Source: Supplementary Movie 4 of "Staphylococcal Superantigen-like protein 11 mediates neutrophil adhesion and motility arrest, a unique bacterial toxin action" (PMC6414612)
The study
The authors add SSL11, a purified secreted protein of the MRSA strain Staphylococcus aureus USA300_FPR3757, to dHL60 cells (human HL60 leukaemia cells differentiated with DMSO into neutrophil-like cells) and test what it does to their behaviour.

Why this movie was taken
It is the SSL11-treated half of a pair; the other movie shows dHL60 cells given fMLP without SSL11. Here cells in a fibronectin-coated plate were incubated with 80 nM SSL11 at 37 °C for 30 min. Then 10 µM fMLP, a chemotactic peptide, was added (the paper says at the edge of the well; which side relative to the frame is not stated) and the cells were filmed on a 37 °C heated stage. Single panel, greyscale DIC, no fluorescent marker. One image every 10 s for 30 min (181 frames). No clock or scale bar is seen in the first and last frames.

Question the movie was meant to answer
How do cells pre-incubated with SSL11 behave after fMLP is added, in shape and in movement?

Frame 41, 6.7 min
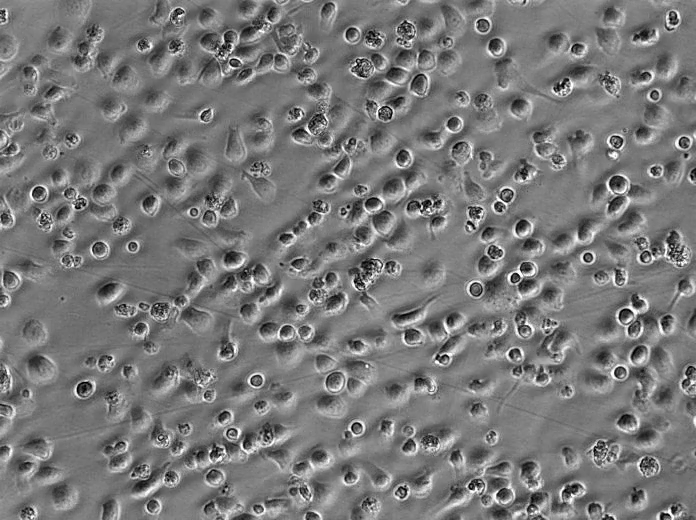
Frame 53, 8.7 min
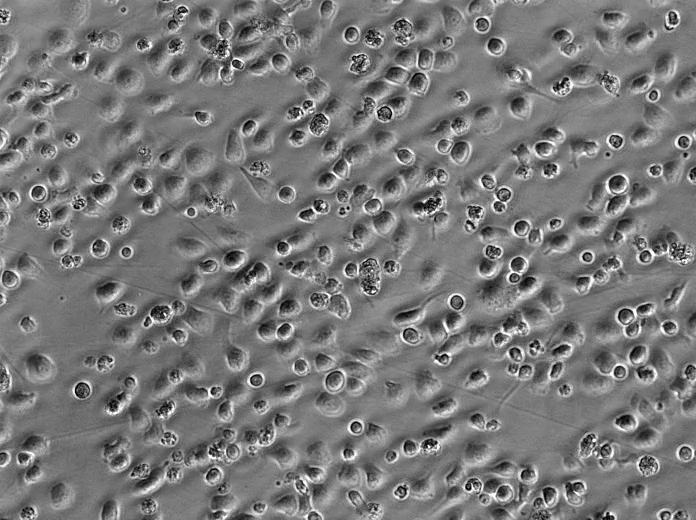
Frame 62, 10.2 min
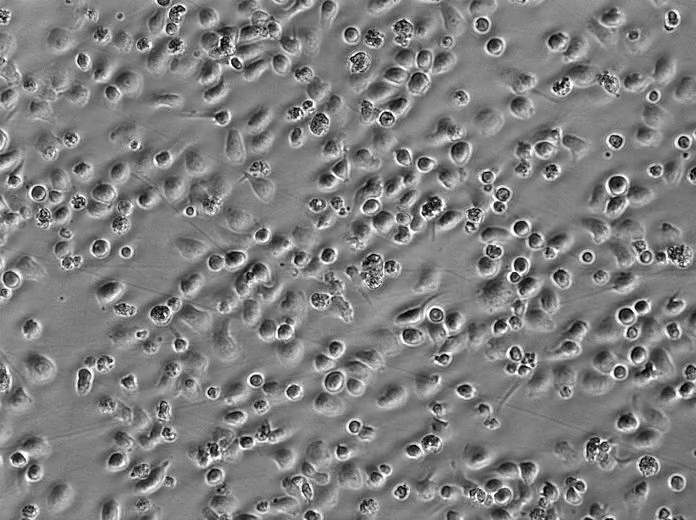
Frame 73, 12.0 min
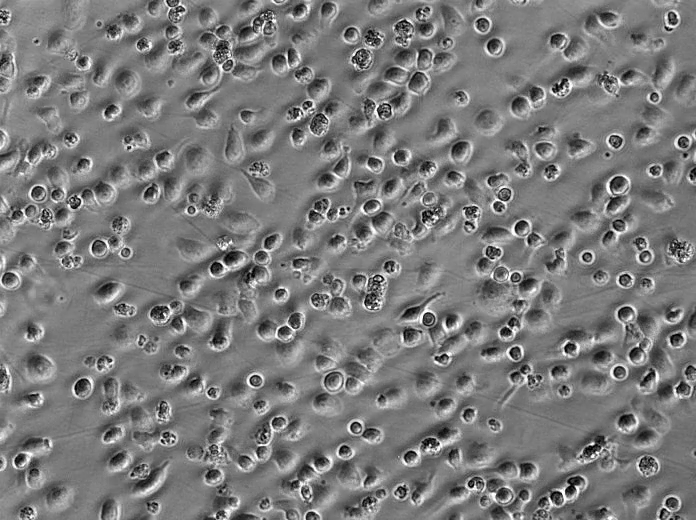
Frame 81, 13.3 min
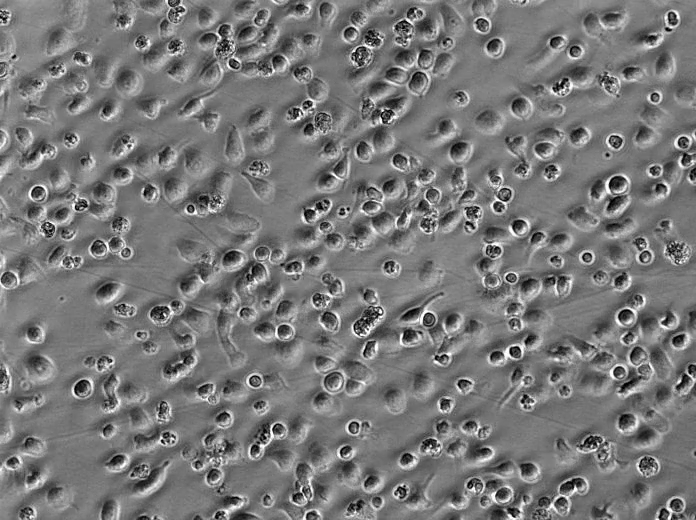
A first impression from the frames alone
In tethered cells the front lets go before the rear. Seen: several cells that have drawn out a tail return to its anchor. The stalked cell recoils nearly two diameters in about 50 s (24.0 to 24.8 min). Normal crawling needs the opposite order, with the rear releasing while the front grips. Established: PSGL-1 concentrates at the uropod of polarised leukocytes, and SSL11 binds its glycans. Inference: SSL11 might strengthen adhesion mainly at the rear, reversing the usual front-rear difference. That is a more specific idea than generally increased stickiness, and the fast recoil argues against loss of contraction.

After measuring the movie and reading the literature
Stuck white-blood-like cells slide back along tails
Three of four toxin-treated neutrophil-like cells singled out in one movie did move back along a glued-down tail, but in two of those three the old front stayed attached, and another cell in the same movie released its tail first, so the films do not show a rule that the front lets go first.

First, what is missing. The claim needs a blinded count of front-first against rear-first release in matched controls, and adhesion or polarity imaging. The count was not done; the imaging cannot be done on these DIC films. My tracker failed its positive control, losing or missing the very cells at issue.

What is seen: three of the four named cells move back along an anchored tail. The stalked cell is clearest: its outer edge is still until frame 145, moves 31.5 px in 40 s, then slows, about 45 px or two to three rounded-cell widths in all. The teardrop cell moves about 37 px in 70 s. The cell beside the empty patch carries its body about 50 px in steps over some 3 min. Drift is below 3 px and there is no splice.

"The front lets go" does not describe most of these. In the teardrop cell the old front stays attached as a short tail; in the empty-patch cell the old end is still held at frame 177; the stalked cell leaves several fibres at its old front. The long-tailed cell does not return: its tail tip slips towards the body, which then retreats only about 10 px. Another cell in the same movie releases its rear first, and one extra cell does retract its old front. The order is mixed.

In controls, 10 hand-picked tailed cells each, I saw no clear return with fMLP alone or SSL11 alone, but two rear-first releases with SSL11 alone. Too few to call it absent. Step reversal is 35/122 here, 95/435 in control and 21/121 with SSL11 alone; against control it is not significant and changes sign with thresholds.

The best explanation, about 50%, is occasional reversal in cells with persistent tail adhesion, front and rear changing roles. Against it, the stalked cell's edge outruns the 99.9th percentile of tracked speeds (0.8 against 0.52 px/s) and slows like a recoil, so passive recoil remains open for that cell. HL60 cells are known to reverse towards a stimulated rear within about half a minute.

The molecular part fails its available test: psgl-/- cells adhere to SSL11 normally, though recoil was not tested. Adhesion strengthened at the tail is the authors' own conclusion in the text, Fig. 2A and the Fig. S5 legend. Long unretracted neutrophil tails are known from other causes. What remains unreported in what I read is the body's return along the tail, seen in a handful of cells and not tied to SSL11.

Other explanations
A. Front-first detachment with passive recoil onto a stronger rear. For: speed above the tracked 99.9th percentile, and slowing, in the stalked cell; the (88,50) cell. Against: fibres kept at the front, new tails at the old front, rear-first release in the same movie. About 25% as the general account; about 50% for the stalked cell alone.

B. SSL11 acting through PSGL-1 at the uropod. Against: psgl-/- dHL60 cells adhere to SSL11 as wild type (Fig. 7; text). This tests adhesion, not recoil. About 3%.

C. Ordinary back-and-forth movement independent of SSL11. Reversal fraction of successive 60 s steps over 8 px: 35/122 here, 95/435 fMLP control, 21/121 SSL11 alone; here v control P=0.12, here v SSL11 alone P=0.047. Over 12 px: 6/47, 15/151, 0/54 (P=0.59 and 0.008). 90 s steps over 10 px: 6/40, 44/157, 7/49 (P=0.11 and 1.0), opposite sign against control. Not excluded, about 20%.

D. Mix-up between neighbours in a crowded field: stalked and teardrop cells can be followed frame by frame; neighbours touch the empty-patch cell. About 5%.

E. Drift or splice: excluded.

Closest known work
Nearest: PMC8595366 (opened in part): HL60 front-rear reversal in channels; motion flips about 27 s after rear stimulation, before Cdc42 polarity; weakly polarised, slower cells reverse more readily. Same: body moves towards the old rear on a similar time scale. Differs: optogenetic, confined, no SSL11 or tether.

PMC6414612 (source; opened in part): same movie and adhesive-tail model; body return not found in passages read.

PMC9630475 (opened in part): H. pylori-infected neutrophils orient to fMLF but cannot retract the uropod and elongate. Differs: no return described in passages read; adhesion reported unchanged.

PMC3808352 (opened in part): filamin-A-null neutrophils polarise to fMLP but keep long tails. Differs: contraction defect, no return in passages read.

PMC10431918 (opened in part): Pecam1-null neutrophils stretched with elongated uropods. Differs: genetic.

Left as new: only the body's return along an anchored tail, with the old front kept in 2 of 3 named cells, under SSL11 plus fMLP. Search results only, unopened: PMC4136924, PMC13694715, PMC3656870.

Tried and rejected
Tests the claim needs: (a) a blinded count of front-first v rear-first release in matched controls: NOT done, only 10 unblinded cells per movie, most of them tethered throughout or unclear; (b) adhesion imaging at both ends, (c) polarity marker, (d) recoil in psgl-/- or sialidase-treated cells: cannot be run on these files.

Automated reversal statistics: direction against control depends on threshold. Positive control failed: the tracker ended the stalked-cell track at frame 145, the empty-patch track at 126, and had none for the teardrop cell, so it neither supports nor excludes a difference. An earlier tracker run printed nothing and was redone. Automatic body centroids jumped to neighbours; replaced by kymograph images and a continuity-constrained edge trace. First stalked-cell kymograph used a wrong axis; redone.

